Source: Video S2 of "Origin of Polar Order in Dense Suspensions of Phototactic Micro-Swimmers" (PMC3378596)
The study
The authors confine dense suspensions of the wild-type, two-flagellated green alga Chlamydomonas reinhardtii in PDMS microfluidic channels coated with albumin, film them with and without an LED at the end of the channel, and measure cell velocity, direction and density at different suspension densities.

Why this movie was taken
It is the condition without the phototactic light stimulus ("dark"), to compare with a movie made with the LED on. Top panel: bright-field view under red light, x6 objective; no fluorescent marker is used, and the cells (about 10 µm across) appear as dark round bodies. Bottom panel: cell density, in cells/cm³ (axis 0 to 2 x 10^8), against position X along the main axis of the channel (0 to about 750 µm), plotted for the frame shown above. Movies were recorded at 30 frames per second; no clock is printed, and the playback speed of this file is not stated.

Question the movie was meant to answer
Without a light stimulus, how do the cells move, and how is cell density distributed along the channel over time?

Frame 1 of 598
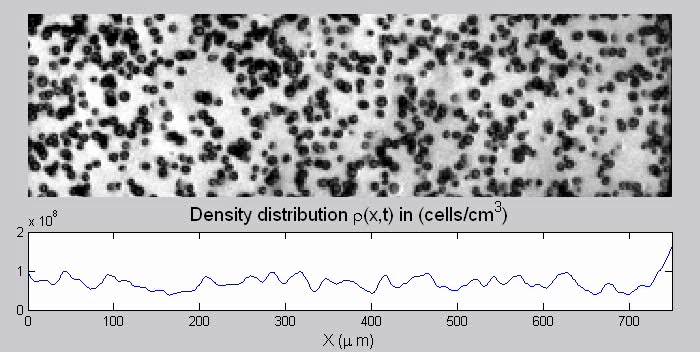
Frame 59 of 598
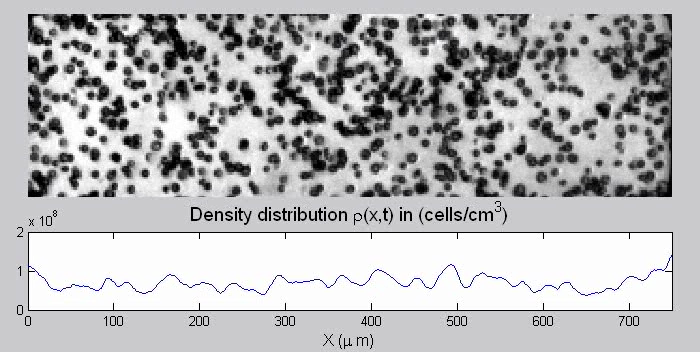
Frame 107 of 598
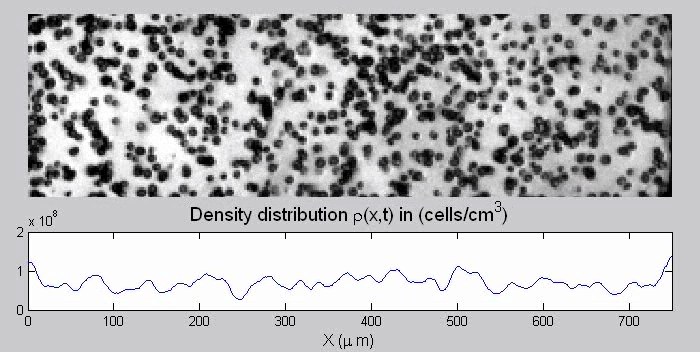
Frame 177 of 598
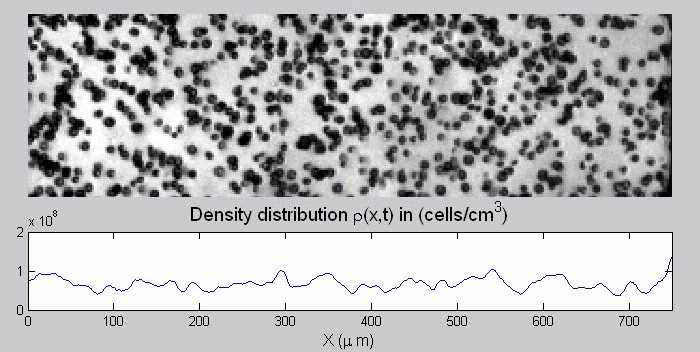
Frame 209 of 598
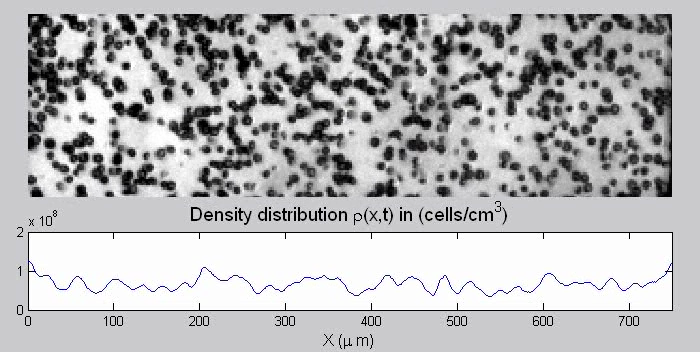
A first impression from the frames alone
Persistent directional lean without a light stimulus and without the pile-up it should cause. Tracking in the notes gives about 60% of followed moving cells heading toward the near end in interval after interval, a net drift near 12 µm/s. If playback is 30 frames/s, 20 s of this drift should carry cells about 240 µm and build a steep gradient. The profiles stay nearly flat in all sampled frames, with only a slight excess in the near half. Inference: cells return by a route that is under-tracked (another depth, or slow recirculation), or the tracked subset is biased. A 'dark' control with a polar order near 0.2 matters for a study of where polar order comes from.

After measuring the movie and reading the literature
Algae in the dark lean without piling up
With the phototaxis lamp off, 57% of 9,784 tracked moving algae head toward one end of a small chamber, yet cells gather there much more slowly than that implies; dark-looking cells lean one way and pale cells the other, so the followed cells probably misrepresent the whole population.

What could not be tested comes first: there is no focal series and there are no tracer beads, so depth was never measured, and closed chamber ends are inferred from Fig. 1.

Chlamydomonas swimming without a phototactic stimulus should head in all directions equally. In this movie the cells that can be followed do not. Of 9,784 moving tracks, 5,553 (57%) go left; weighting by track length gives the first reader's 60%. The drift is negative in all 20 one-second blocks and has an upward component too. The lean reverses when the movie is mirrored or run backward, and unbiased synthetic swimmers give 50%.

The cells are not being carried. A flowing fluid would make left-swimmers look faster, but speeds match to about 1 µm/s overall. The lean is one of heading.

The missing pile-up is also real. Tracked traffic should have added about 100 detected cells to the left third, which gained about 6. Covered area allows a population drift of only 0.2-3.6 µm/s. The comparison works where it can be checked: just after the LED comes on in Video S1, tracks and accumulation agree near 50 µm/s, though later lit windows are too crowded to use.

The followed cells are a mixed sample. In the darkest quartile 1,707 of 2,446 tracks go left; in the palest, 1,371 of 2,446 go right. Short tracks lean right and long ones left, so following favours the left-goers. This is enough to make the tracked drift untrustworthy, but not to close the balance: all linked steps still average 6.7 µm/s leftward, and the unlinked 15% would have to go right at 25-38 µm/s.

Depth would explain two classes of cell, and darkness does persist along a track. Two results count against it. A cell's darkness shifts when it turns, and the same pale/dark split appears in Video S1 before the LED, where the net lean is only 281 of 535. Both fit an optical effect in which heading changes how a cell looks. I cannot decide between these. Traffic through the side ports exists but mostly in the middle third.

The paper calls the dark state isotropic, yet Fig. 4B shows one dense dark sample near 0.18 and another near 0.05. A lean of this size is therefore plotted, not discussed, and not tied to this movie. What remains new is the opposite lean of pale and dark cells and the failed mass balance, in one movie. Chiefly this is a caution that polar order from followed cells can differ several-fold from population transport.

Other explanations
1. Heading-dependent appearance, population nearly isotropic (about 35%, included above). For: split repeats in S1, darkness shifts on turning. Against: within-track effect is only a third of the between-track one.
2. Exchange through the side inlet and outlet of Fig. 1 removes arriving cells: about 12%. For: net upward traffic of about 100 is concentrated in the middle third. Against: net exit at the top of the left third is 6 cells while 10 enter below, so the left third should still gain. The crop's position relative to walls and ports is inferred, so the closed-end assumption is not proven.
3. Real weak taxis of all cells, just beginning to redistribute them: about 8%. For: left coverage rises and right falls. Against: rate is about 3 to 40 times below the tracked drift; palest quartile goes the other way.
4. Bulk fluid flow or recirculating fluid: under 5%. Against: equal speed with and against the lean; slow objects average -0.03 µm/s. The -1.7 offset in dark cells leaves room for a small flow.

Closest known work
Nearest: PMC3378596 (source, opened). Same: polar order up to about 0.18 in one dense dark sample (Fig. 4B). New here: sign and persistence in this movie, opposite lean of pale and dark cells, and failure of mass balance.
PMC5471259 (opened, passages): measures Chlamydomonas phototactic drift from accumulation and spreading; same flux logic, but with a light stimulus.
PMC7006616 (opened, passages): tracks C. reinhardtii and reports no directional bias without stimulus, the opposite outcome.
PMC10319813 (opened, passages): collective migration in ammonium chemotaxis; different stimulus.
PMC9586295 (abstract only): wall turns and gyrotaxis in another alga; possible mechanism only.
Searches 26-28, 31-33, 36, 37 found no report of a dark lean split by appearance.

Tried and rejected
Point-based van Hove averages: rejected because the lit positive control gave -11 µm/s where tracks and mass balance give about -45; pale values were unstable. Cross-correlation centroids used for direction only, as stuck cells pull them to zero. Crowding as the bias: rejected. Mass balance in lit frames after kept frame 200 is unreliable: raw and overlap-corrected coverage disagree with each other and with tracks (for example +2.1, -35.2 and -19.9 at mid-channel), so the positive control holds where density is moderate, as in the dark movie.

